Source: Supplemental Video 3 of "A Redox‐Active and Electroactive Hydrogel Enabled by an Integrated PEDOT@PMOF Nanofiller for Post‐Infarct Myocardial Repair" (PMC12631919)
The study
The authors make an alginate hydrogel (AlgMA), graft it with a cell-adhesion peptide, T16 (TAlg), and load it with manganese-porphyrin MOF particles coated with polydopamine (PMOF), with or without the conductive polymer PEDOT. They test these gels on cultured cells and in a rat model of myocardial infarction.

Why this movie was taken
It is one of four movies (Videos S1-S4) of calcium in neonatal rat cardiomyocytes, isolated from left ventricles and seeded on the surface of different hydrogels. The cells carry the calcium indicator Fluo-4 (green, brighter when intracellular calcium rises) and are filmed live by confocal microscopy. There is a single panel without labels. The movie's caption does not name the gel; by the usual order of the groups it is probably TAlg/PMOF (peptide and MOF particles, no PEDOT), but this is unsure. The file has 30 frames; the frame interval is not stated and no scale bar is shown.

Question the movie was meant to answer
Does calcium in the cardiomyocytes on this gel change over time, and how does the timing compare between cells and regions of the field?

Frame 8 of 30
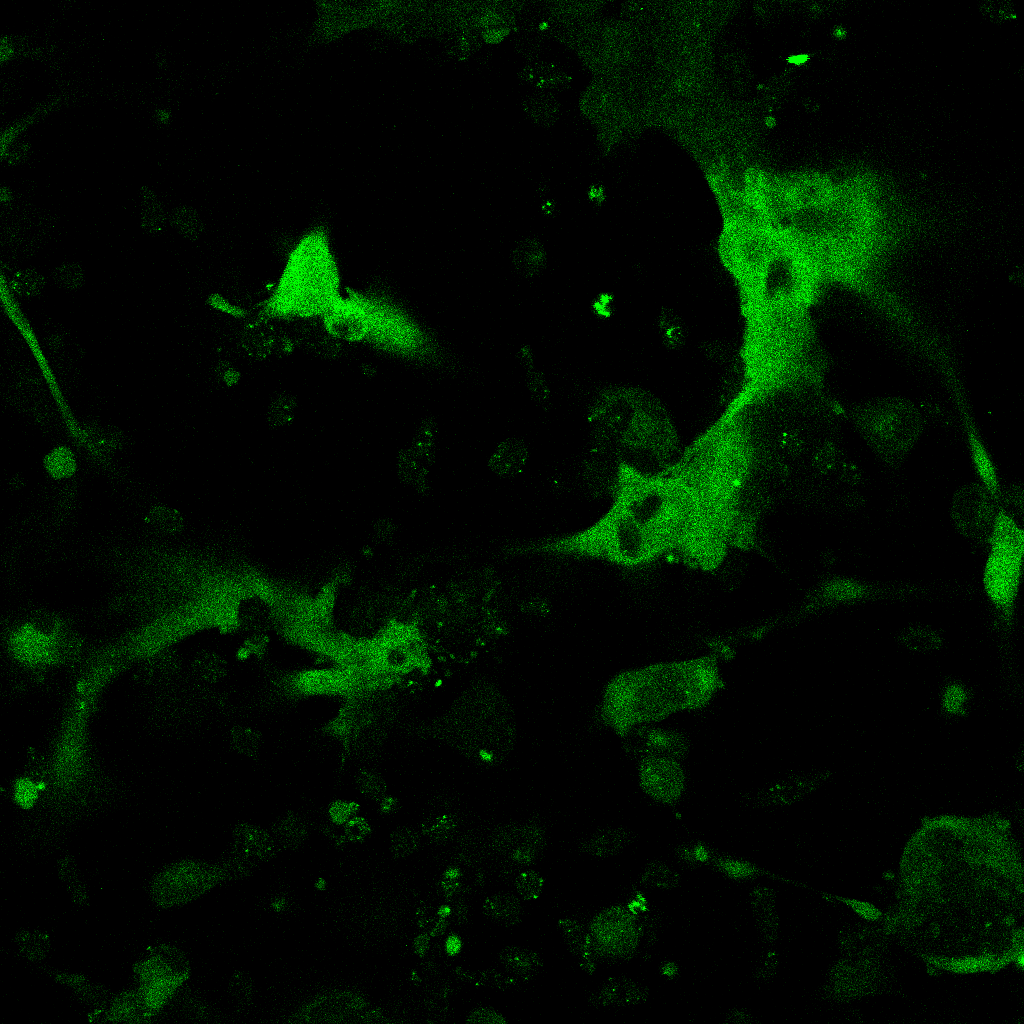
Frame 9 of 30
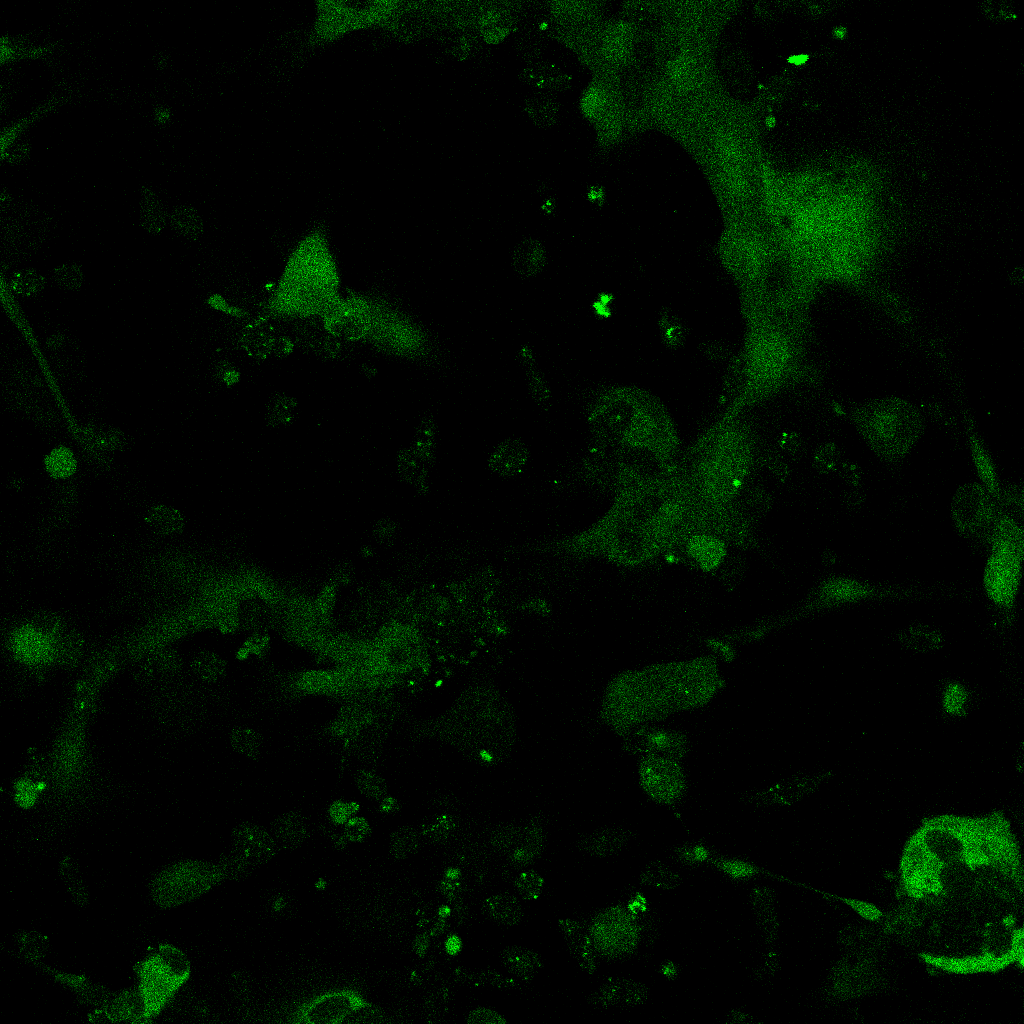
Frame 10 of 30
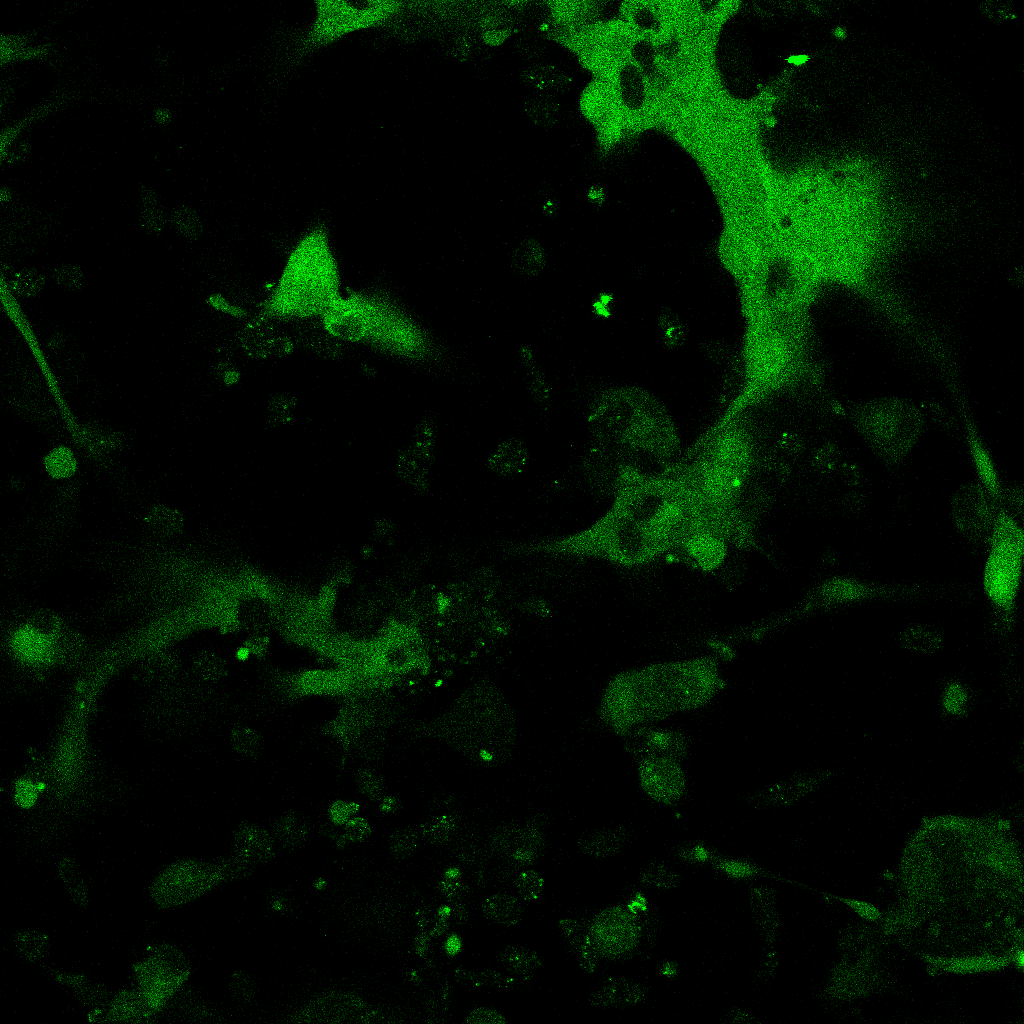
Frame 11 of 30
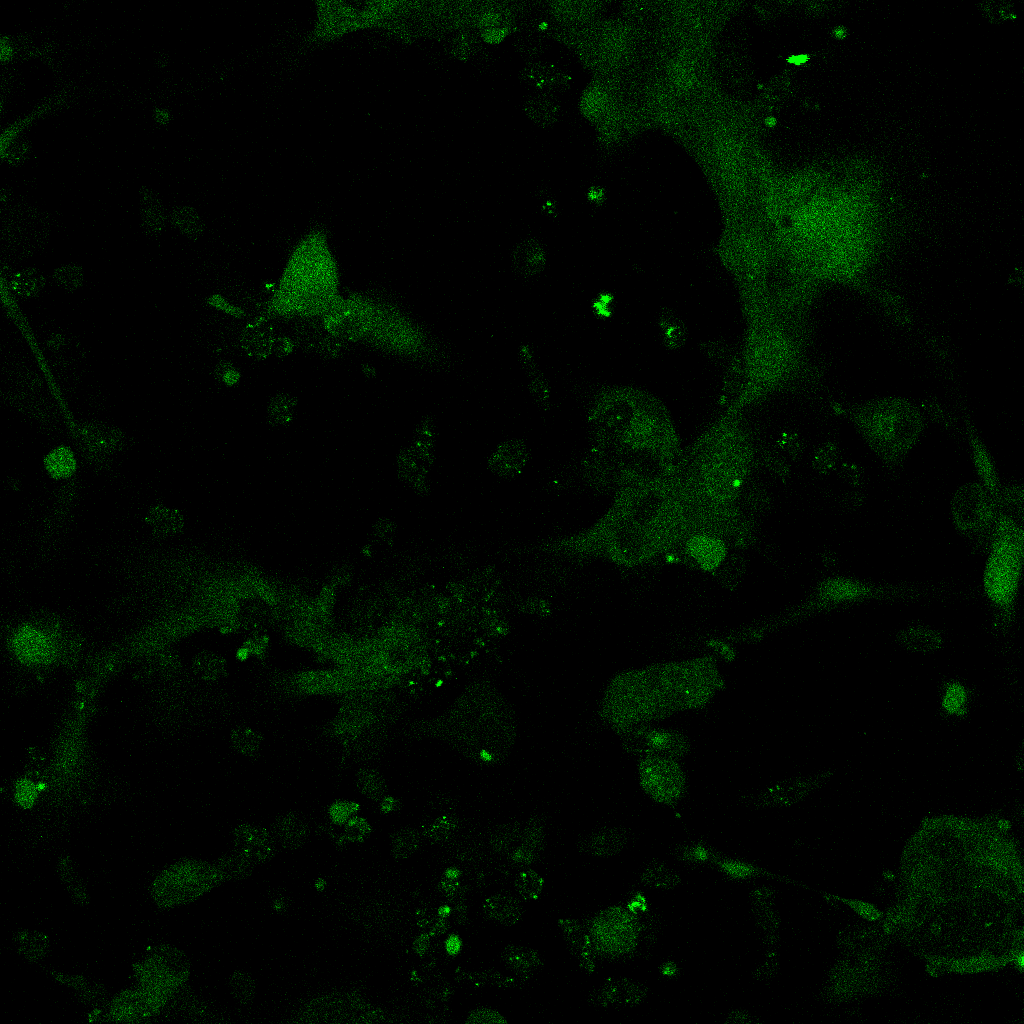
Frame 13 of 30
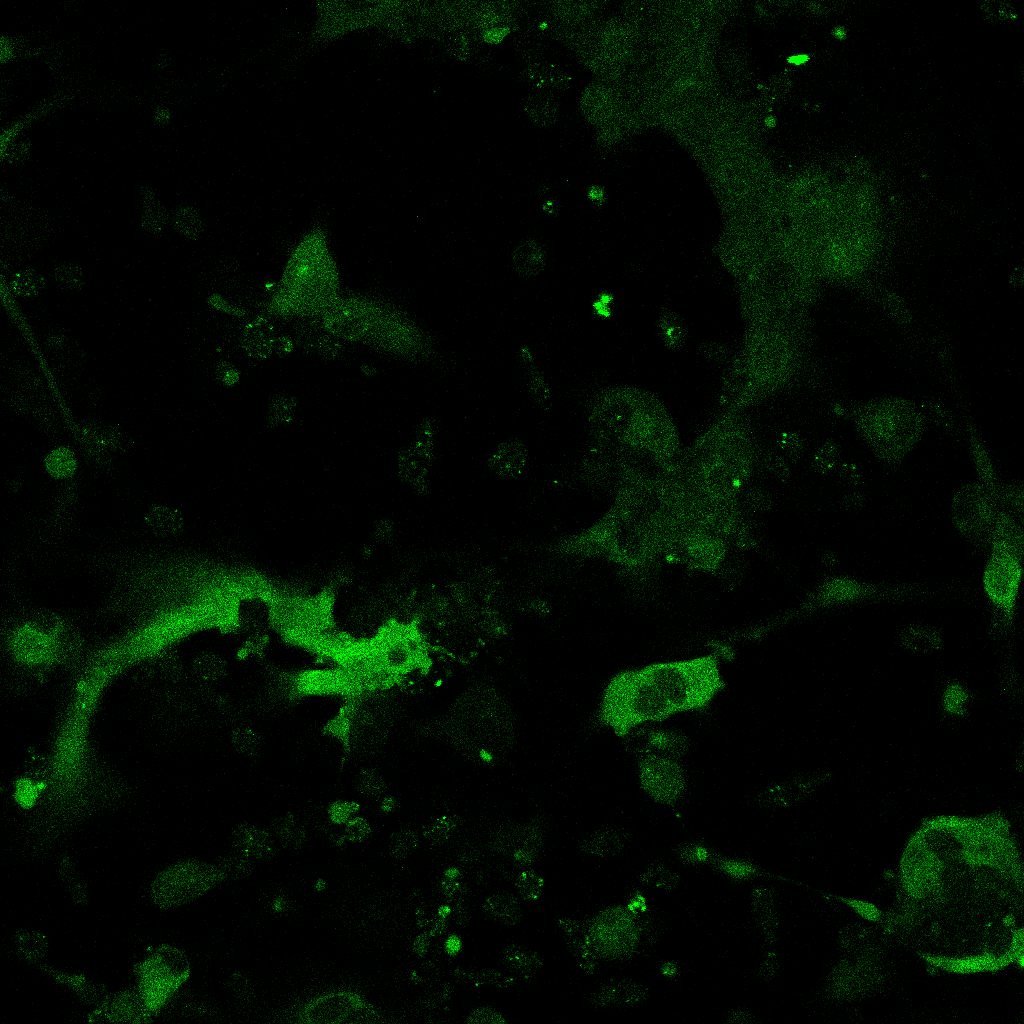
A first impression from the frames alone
Early beat 4 and the weak rises at frames 15 and 19 may be one phenomenon: premature events at a similar delay after a beat, only one of which captured the sheet. Seen: the lower cells brighten again after beats 3, 5 and 6. At frame 9 the large lower-right cell lights strongly and the whole sheet fires at frame 10. At frame 15 several lower cells rise weakly, and at frame 19 the large cell reaches about half a transient while the blocky cell stays raised. The sheet does not fire at frame 16 or frame 20. Inference: if scan height is read as time, all three events follow the preceding beat by roughly 1.6 to 2 frames. The notes treat the early beat and the weak rises separately. A similar coupling interval suggests triggered activity (calcium-driven afterdepolarisation) or a local echo in a weakly linked lower group, with propagation succeeding once and failing twice. Comparable events are not evident after beats 4 and 7, so the behaviour is intermittent. Established: spontaneous sarcoplasmic reticulum release can depolarise the membrane through the sodium-calcium exchanger and trigger extra beats.

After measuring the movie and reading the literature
Early extra beats that sometimes fail to spread
In this one film of rat heart cells, three of seven beats were followed within about one to two seconds by an extra calcium rise in the lower cells; after one of them the whole network fired, and after two the main sheet of cells did not.

The decisive tests, voltage recording, faster imaging and channel or gap-junction block, cannot be run on this film, and two of the three delays cannot be measured tightly. What follows is a sound observation with an unproven cause.

The cells are filmed line by line, at about one second per frame if Fig. 3h's axis is right. A beat appears as a straight edge across the image, and scan row is time. Eight full beats occur. Beat 4 comes only 1.6 frames after beat 3; the other intervals are 3.0 to 5.8.

Of seven beats that can be followed, three (3, 5, 6) have an early second event and four do not. One second event is beat 4 itself. The other two are the partial rises at frames 15 and 19. Against each region's own decay, the large lower-right cell rises by 12 to 57% of its maximum, the blocky and left-bottom cells by 16 to 24%, the sheet top by about 2%. The sheet does not fire a frame later. Non-beating cells are steady and the image does not move. The sheet is not wholly silent: its lower part rose 8-9% at frame 15, and residues of 2-3% remain at its top.

Are these one phenomenon? If the large cell fired at full size, its three regions agree on delays of 1.43-1.50 and 1.55-1.56, near beat 4's 1.6. But with one sample per frame a large early rise and a small late one look alike, so this rests on an assumption. Full size is excluded in several neighbours. The implied size generally falls away from the large cell, yet not smoothly, and distance is confounded with scan row. The large cell is seen first in one of eight beats, beat 6; the start of beat 4 is unresolved.

Video S4 gives indirect support: six of seven starting beats are followed at 1.28-1.45 frames, all six captured, with pauses of 2.6 to 4.2 frames between couplets. Video S2 has one clear pair; Video S1 could not be read. No failed event was shown in another movie, but the same model was not run there. One field per gel cannot compare gels.

The paper plots beats 3 and 4 in three regions without comment and omits the large and blocky cells; the S16 graphic was not opened. The nearest work opened, drugged rat trabeculae, shows synchronised, sometimes captured releases at shorter delays. This is a possible new example of a known kind; cause and mechanism are untested.

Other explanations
1) Two different things: beat 4 is an early beat from elsewhere or outside the field, and the later rises are local calcium release without action potentials (about 27%). For: the rises are below full size in most cells; beat 4's origin is unseen. Against: several separate cells (large, left-bottom, blocky, bottom-left) rise in the same frame both times, which independent releases would not explain.
2) Independent lower pacemaker with exit block (about 12%). For: the large cell leads beat 6. Against: events at 9.79, about 15, 17.93 and 19.5 share no period, and the large cell then stays quiet until 23.64 and again from 23.64 to 29.48.
3) A beat entering from tissue beyond the lower edge and fading as it spreads up (about 7%). For: the large and left-bottom cells lie at the frame edge. Against: nothing decisive.
4) Artefact from focus, motion, decay tail or scan phase (under 2%). Against: non-beating cells unchanged, shift at most 0.1 px, and the large cell's top goes from 1.3 to 2.0 times baseline between frames 18 and 19.
Mechanism (afterdepolarisation or local echo): cannot tell. About 1.5 s is long beside the 0.31-0.70 s after-contractions of drugged rat trabeculae, and very long for an echo in so small a field (inference).

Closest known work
Nearest: PMC6062622 (opened, passages). Rat trabeculae with isoproterenol and caffeine: diastolic calcium waves synchronise among neighbours at preferred delays (after-contractions at 310, 578, 702 ms) and can trigger a propagated contraction. Same: several cells together, preferred delay, sometimes captured. Differs: trabeculae, drugs, much shorter delays.
PMC13351706 (opened, passages): computer model in which weak coupling decides whether a small calcium-releasing cluster triggers a beat. Same: local source, success depends on coupling. Differs: simulation only.
PMC5644204 (opened, passages): neonatal rat monolayers with progenitor cells, slowed conduction and more tachyarrhythmia. Same: cell type, heterogeneous substrate. Differs: electrodes, no failed calcium events.
PMC9221049, PMC5689829, PMC12900431: abstract openings only; ectopic-beat and phase-resetting models.
Left as new: one captured and two failed events in undrugged neonatal cells on hydrogel, in one movie. None found in print, within PubMed Central searches only.

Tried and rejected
Nucleus-to-cytoplasm contrast as a clock for event age: ratio flat at all phases, no timing. Row-ratio map with per-pixel minimum baseline: biased by noise, replaced by a resting-frame baseline (then 13). Automatic edge detection: works for S4 apart from one edge at 12.80 that I removed (small jump of 0.16 against 0.6-0.8), but gives many false edges in this movie and S2. Tile-peak counts in the other movies: confounded by scan phase, not used. Exponential fit failed for one bottom-left region (SD 0.4; excess at frames 15 and 19 only +0.3 SD), so that region gives no support from that fit.

